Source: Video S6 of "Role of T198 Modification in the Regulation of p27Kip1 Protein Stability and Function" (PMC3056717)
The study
The authors change the last amino acid of the cell cycle inhibitor p27 (threonine 198) and test, in several cell lines, what this does to the protein's stability, to cell growth and to cell motility. T198E is a substitution meant to mimic phosphorylation of this residue. Stathmin is a microtubule-destabilizing protein that binds the C-terminal part of p27.

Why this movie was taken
It belongs to the cell motility experiments. U87MG human malignant glioma cells were co-transfected with EGFP-p27 T198E (green) and DsRed-stathmin (red) and filmed while adhering to fibronectin, by time-lapse confocal microscopy in a single confocal plane. Yellow marks overlap of green and red. Cells expressing only one of the two proteins are also in the field. One panel, 18 frames; the caption gives adhesion on fibronectin for 2 h, but the frame interval for this movie is not stated, and no clock or scale bar is visible in the first and last frames.

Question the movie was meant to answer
Where are p27 T198E and stathmin found in cells adhering to fibronectin, and do their signals overlap or not over time?

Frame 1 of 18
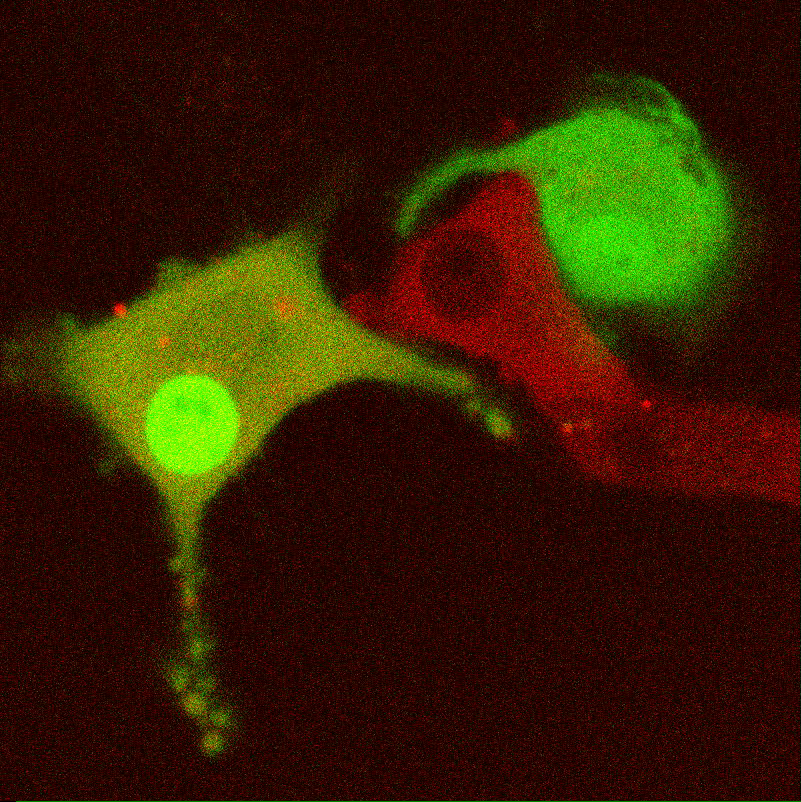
P27 normally works in two compartments: in the nucleus it restrains cyclin-CDK complexes, and in the cytoplasm, according to other work, its C-terminal part binds stathmin and limits stathmin's ability to destabilize microtubules, with phosphorylation of T198 proposed to regulate that binding [PMC6442415]. Whether this slows or speeds migration depends on the cell context. T198E alters this very residue, so the movie asks whether the mutant still shares space with stathmin while glioma cells adhere to fibronectin.

The co-expressing cell is already attached and polygonal, with tapering processes, two of them ending in bead-like swellings that are probably retracting tails or varicose protrusions. It concentrates p27 T198E in its nucleus, sparing small areas that are probably nucleoli, but also keeps a sizeable cytoplasmic pool that overlaps diffuse stathmin out into the processes. Such overlap shows a shared compartment, not binding. A few stathmin-rich spots with little p27, including one right at the cell edge, may be vesicles or aggregates.

The neighbours act as references. Two adjoining stathmin-only cells keep stathmin mainly in the cytoplasm, with darker nuclei. The co-expressing nucleus, by contrast, gives a stathmin-channel signal almost as strong as its cytoplasm; bleed-through from intense EGFP probably contributes, but nuclear stathmin is not excluded. The p27-only cell, rounder and pressed against the nearer of the two, fills its cytoplasm with p27 as well as its nucleus, so cytoplasmic p27 T198E does not require DsRed-stathmin.

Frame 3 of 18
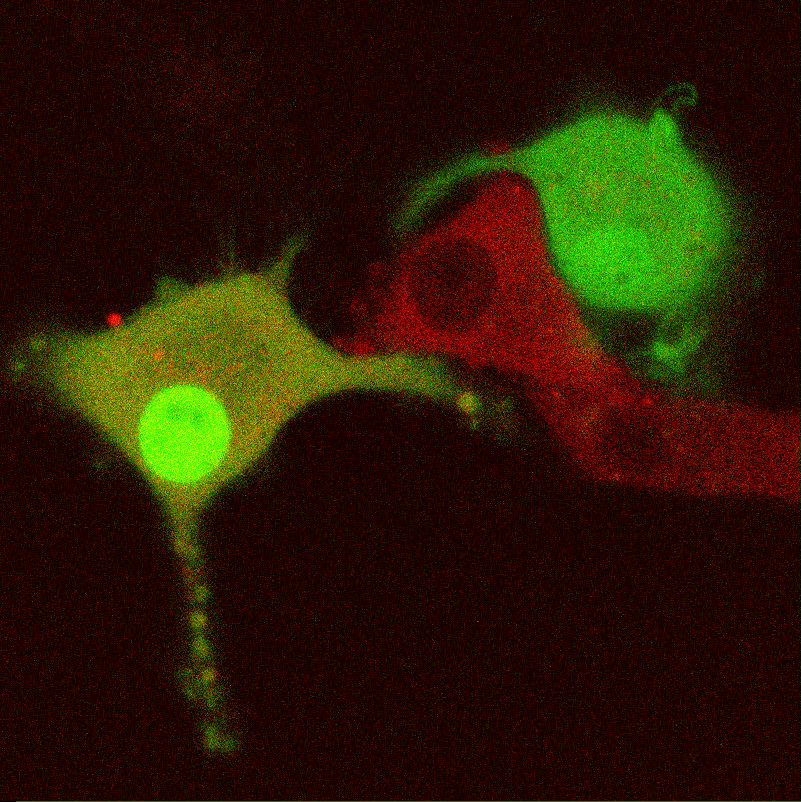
The co-expressing cell is remodelling its edge while p27 T198E and stathmin keep the same distribution. Its broad corner facing the neighbours narrows to a spike and then draws back, leaving a thin process and fine strands that are probably retraction fibres still attached to fibronectin. Actomyosin contraction against adhesions that have not yet released would produce this shape. In the process beside the stathmin-only cells, the terminal bead moves inward, leaving only a faint tip beyond it, whereas the long beaded process keeps its length as its beads rearrange, so the cell is not collapsing as a whole.

The p27-only cell trades its arched peripheral folds for a small curled one and raises new folds on the side near the second stathmin-only cell, which looks like active membrane ruffling.

Nuclear p27 stays strong, and its cytoplasmic pool still overlaps stathmin through the remodelling edge. The stathmin-rich patch near the withdrawing corner is no longer distinct; it may simply have left the confocal plane. The stathmin-rich spot on the cell's edge stays in place.

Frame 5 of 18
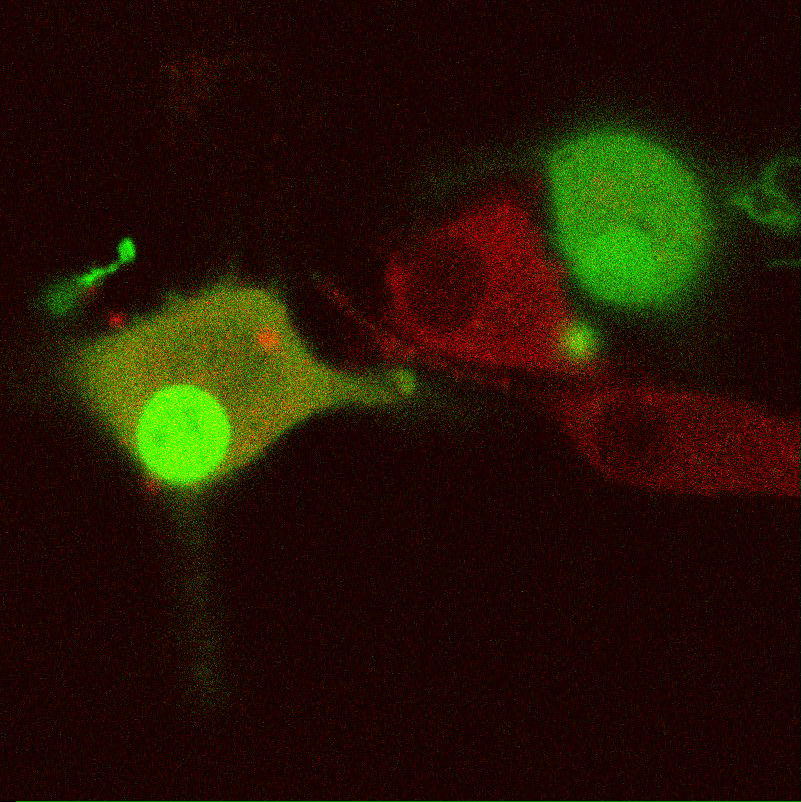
The co-expressing cell's long process is starting to shorten, although the attached cells also look more compact because the confocal plane sits higher in them. That process blurs along its whole length, yet its visible tip has moved inward by about half a nuclear diameter since frame 3, more in the last step than in the one before, so its end has probably begun to release from fibronectin. The process toward the neighbours ends nearer the body in a rounded swelling, where true shortening may add to the focus change. The p27-only cell's arched extension fades with focus, while curled p27-containing folds, probably ruffles, appear farther from its body.

The two stathmin-only cells, broadly joined at first, draw apart until their junction is thin. A thin stathmin-containing strand now runs from the nearer one toward the co-expressing cell, perhaps a retraction fibre. A round body with both signals brightens beside that cell, perhaps a bleb or overlapping cell parts.

A p27-rich strand of unknown origin enters beside the co-expressing cell. That cell keeps its intense nuclear p27 T198E and its cytoplasmic overlap with stathmin, while the stathmin-rich patch near its corner becomes prominent again.

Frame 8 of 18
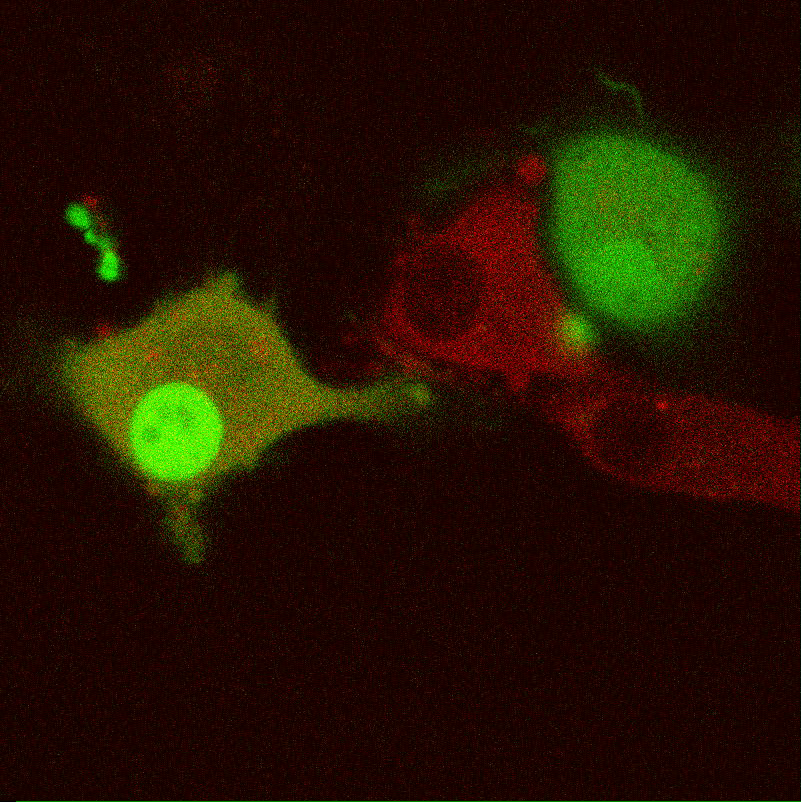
The co-expressing cell is now withdrawing its long process. The tip moves toward the body by about 0.7, 0.5 and then 0.3 nuclear diameters per frame, until only about a third of the original length remains. A fast start that dies away is what a tail released from fibronectin should do as actomyosin and elastic recoil pull its contents inward; the sharper outline of the remnant partly reflects returning focus. The process toward the neighbours persists, and small spikes form along other edges, so the retraction is local. The nucleus and body shift only slightly.

p27 T198E and stathmin still overlap in the shrinking process and cytoplasm, with p27 concentrated in the nucleus, so retraction does not visibly sort them apart. The large stathmin-rich patch fades, perhaps by leaving the plane.

The first stathmin-only cell raises a rounded, bleb-like bulge beside the p27-only cell, whose far-side folds vanish as a thin strand appears elsewhere. The separate p27-rich strand moves and folds into a beaded form; it could be a ruffle crest or a detached fragment.

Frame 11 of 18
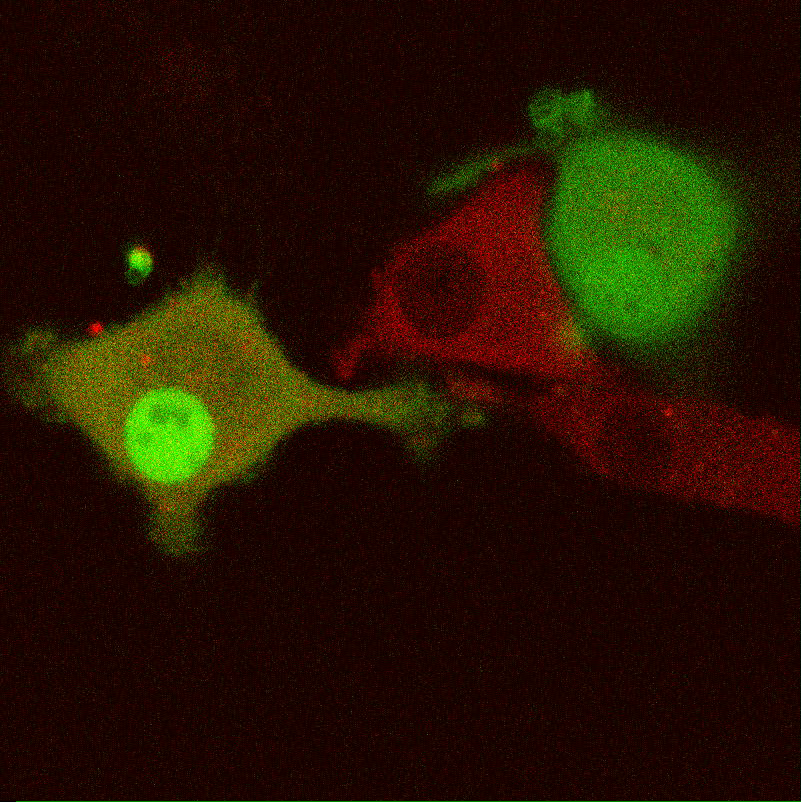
The co-expressing cell's long process has stopped retracting and stands as a broad stub, so its contents may have been drawn in faster than the remaining adhesions released. Irregular lobes now show at the end of the process toward the neighbours and at the opposite corner. Their outlines change from frame to frame, as actin-driven ruffling would produce, but faint, blurred lobes were already there while the plane was higher. The plane has dropped again, since the p27-only cell's section grows by about a fifth and its arched extension returns, so the lobes need not be a switch from withdrawal to protrusion. With active edges at both ends and only a slight nuclear shift, the cell shows no settled direction of travel.

p27 T198E still overlaps stathmin in the cytoplasm and stub. The lobes look richer in p27, but the weaker stathmin signal may simply be lost in noise there.

The p27-only cell's thin strand gives way to looping, then ring-like folds, consistent with ruffles curling into cups; uptake is not shown. The first stathmin-only cell loses its bulge and shows a small projection toward the co-expressing cell, while a separate stathmin-rich piece lies beside the lobed tip. The p27-rich strand folds into a compact body containing some stathmin-channel signal, making a detached fragment likelier than a ruffle crest.

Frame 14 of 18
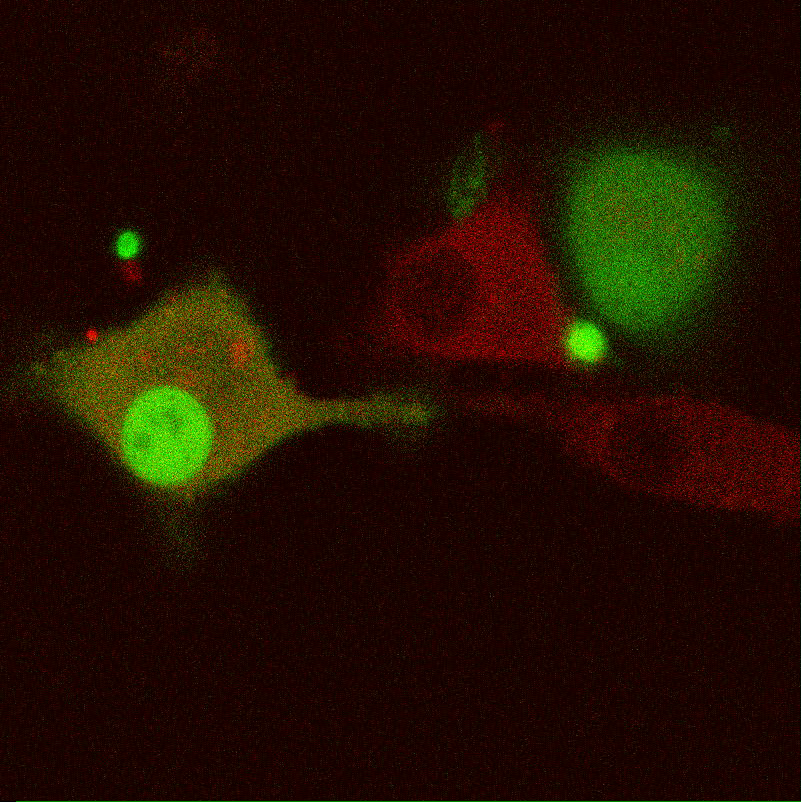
A slender stathmin strand now runs from the second stathmin-only cell toward the co-expressing cell's process, so that the two nearly meet end to end. It could be a new process of that cell, or one drawn out as a clear gap opened between the two stathmin-only cells. It carries hardly any p27, so the p27 pool stops at the co-expressing cell's own tip.

Some of the compaction again comes from a higher confocal plane. The co-expressing cell's stub blurs without losing its reach, and the domed p27-only cell gives a smaller section. The process toward the neighbours shows less of its lobed tip and narrows, though low lobes may lie below the plane. p27 T198E and stathmin still overlap in its cytoplasm. The stathmin-rich patch near the edge facing the neighbours brightens again where it lay in frames 1 and 5, so it is probably a lasting vesicle cluster or aggregate that drifts in and out of the plane.

Between the first stathmin-only and p27-only cells, the round two-signal body sharpens and becomes strongly p27-rich, as expected for a bleb or cell fragment above the substrate. The p27-only cell's ruffles remain short-lived: one curled fold appears and nearly vanishes, while another, beside the stathmin-only cell, loops and stands up. The separate fragment rounds up with a stathmin-rich piece beside it.

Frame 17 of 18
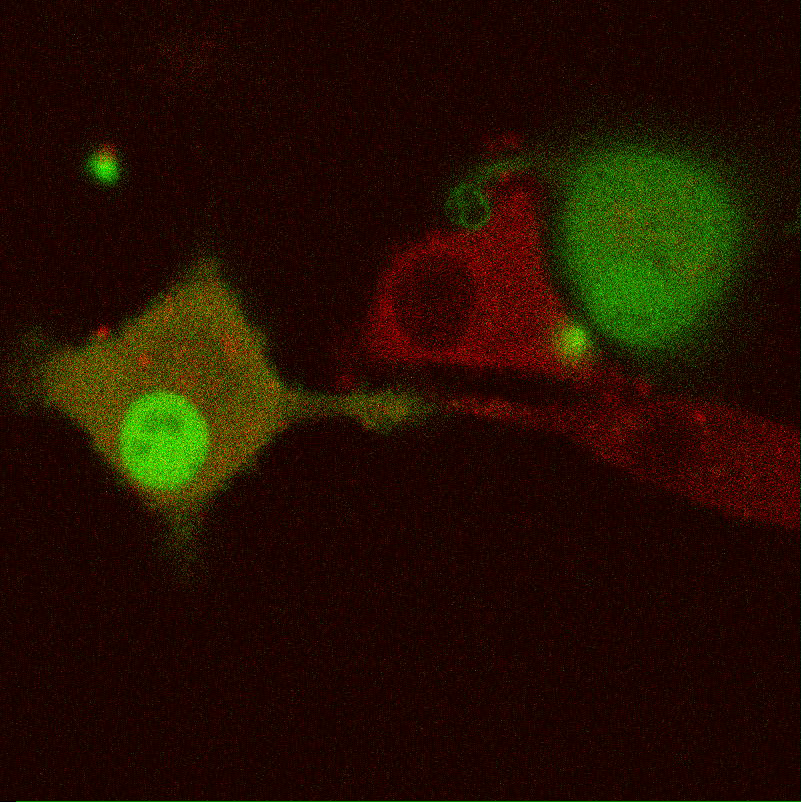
The co-expressing cell keeps its four-cornered, anchored shape, and its process now lines up end to end with the strand from the second stathmin-only cell. That strand becomes brighter and better defined, leaving only a narrow, dim gap at the co-expressing tip, so the cells may be touching through their processes, although this plane cannot show a junction. The co-expressing cell's process thins near the body while its end widens again into an irregular lobe, mostly in the last step. The spikes at its other corners also show more clearly; a lower confocal plane could explain part of this.

p27 T198E still fills the nucleus and overlaps stathmin out to the lobe, while the neighbour's strand stays almost free of p27. The stathmin-rich patch fades, by dispersal or by leaving the plane, but the spot on the cell's edge remains.

The p27-only cell's fold rounds into a ring-like cup, now joined to its body by a thin strand, which supports its being that cell's own membrane extension. The round p27-rich body dims and blurs, as expected if it sits above the substrate. The separate fragment drifts farther away and its stathmin-rich part changes sides, consistent with loose, tumbling debris. The two stathmin-only cells now appear to touch near the round body, though they remain separated along most of their facing edges.

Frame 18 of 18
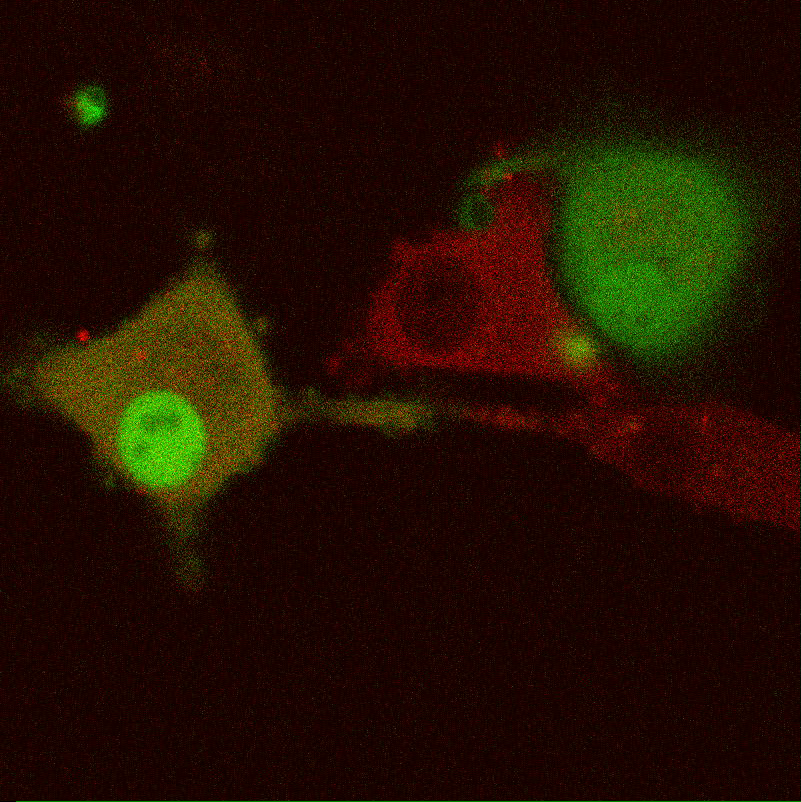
The co-expressing cell ends the movie still anchored at its corners and without a settled direction, its nucleus almost where it was one frame earlier. The stub left by the withdrawn process has become a slender tail with a small knob at its end, reaching slightly farther than one frame before, so that corner is still holding or re-extending. Small knobs carrying both signals also stand at another corner and along the edge facing the neighbours. They could be new protrusions or swellings on retraction fibres, although a lower confocal plane may have just brought them into view. The lobe on the process toward the neighbours becomes narrower and more elongated, still end to end with the second stathmin-only cell's strand and without advancing the body. The stathmin-rich spot at the opposite edge has kept its place there since the first frame, so it is probably attached to this cell rather than passing debris.

p27 T198E and stathmin still overlap through the cytoplasm and into the processes, while p27 dominates the nucleus. Their shared compartment has therefore survived retraction and later edge remodelling, though this does not show binding.

The p27-only cell's ring-like cup fades as its connecting strand thickens, and the first stathmin-only cell's edge becomes more irregular. The loose fragment drifts on.

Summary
P27 acts in the nucleus on cyclin-CDK complexes and, in other work, in the cytoplasm, where its C-terminal part restrains stathmin [PMC6442415]. Here glioma cells anchored to fibronectin remodel their edges while p27 T198E and stathmin keep nearly constant distributions. Times are frame numbers because the interval is unknown. The co-expressing cell starts polygonal, with a long beaded process (frame 1). It narrows one corner by frame 3, then withdraws the long process to a stub between frames 4 and 9, fast at first and then slowing, probably by adhesion release, recoil and actomyosin contraction. The stub later becomes a slender tail that reaches about a quarter of a nuclear diameter farther (frame 18). Lobes and knobs come and go at its tips, partly because the confocal plane is low in frames 1–3, 9–11 and 17–18 and higher in frames 5–7 and 13–16. Its nucleus shifts by about a third of its own diameter, no more than the nearer stathmin-only cell's nucleus, so it settles on no direction. The two stathmin-only cells, joined at first, draw apart, and from frame 13 a strand from the second runs end to end toward the co-expressing cell's process. The rounder p27-only cell makes short-lived curled folds that look like ruffles, and a p27-rich fragment drifts away.

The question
The movie answers this partly. In the one clear co-expressing cell, p27 T198E and stathmin overlap diffusely through the cytoplasm and into the processes throughout, including retraction (frame 8) and the end (frame 18). The nucleus is less clear. p27 is intense there, and the stathmin-channel signal is almost as strong as in the cytoplasm at first (97%), falling to 72% as EGFP fades, against about 40% in a stathmin-only cell. Bleed-through explains part of this, so the overlap cannot be called purely cytoplasmic. A few stathmin-rich spots show little p27. The cytoplasm's drift from p27-rich toward stathmin-rich needs no p27 turnover: EGFP falls 46% there and 43% in the p27-only cell, DsRed 24% and 22% in a stathmin-only cell, as bleaching would give. Overlap of two diffuse, overexpressed proteins in one plane does not show binding, and without wild-type p27 the effect of T198E cannot be judged.

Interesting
First, p27 T198E is strongly nuclear in the co-expressing cell (nucleus about 2.5 times cytoplasm in the late, unsaturated frames) but only modestly so in the p27-only cell (1.3 times). Co-transfected stathmin is not required, because the paper's Videos S3 and S4 show T198E cells without it that are diffuse or strongly nuclear. Cell cycle stage, expression level or the rounder cell's thickness could explain it, and with one cell of each kind the cause is open. Nuclear-to-cytoplasmic ratios from z-stacks of many expression-matched cells would test it.

Second, the p27-only cell's folds curl into rings (frames 11 and 15–17), resembling macropinocytic cups. I am moderately sure they are ruffles; in Video S3 a similarly rounded T198E cell raises short-lived membrane folds in transmitted light. Uptake is unseen. Fluorescent dextran with a membrane marker, with and without EIPA, would test it.

Third, some stathmin may enter the co-expressing nucleus. In the last frame, bleed-through at the level seen in the p27-only nucleus (about a tenth of EGFP) would account for roughly 40% of the nuclear stathmin-channel signal, leaving a ratio near 0.5, not far above the stathmin-only cell. Confidence is low, since out-of-focus cytoplasm also contributes. Sequential scanning with EGFP-p27-only controls and a p27 mutant that cannot bind stathmin would separate bleed-through from p27-dependent retention.

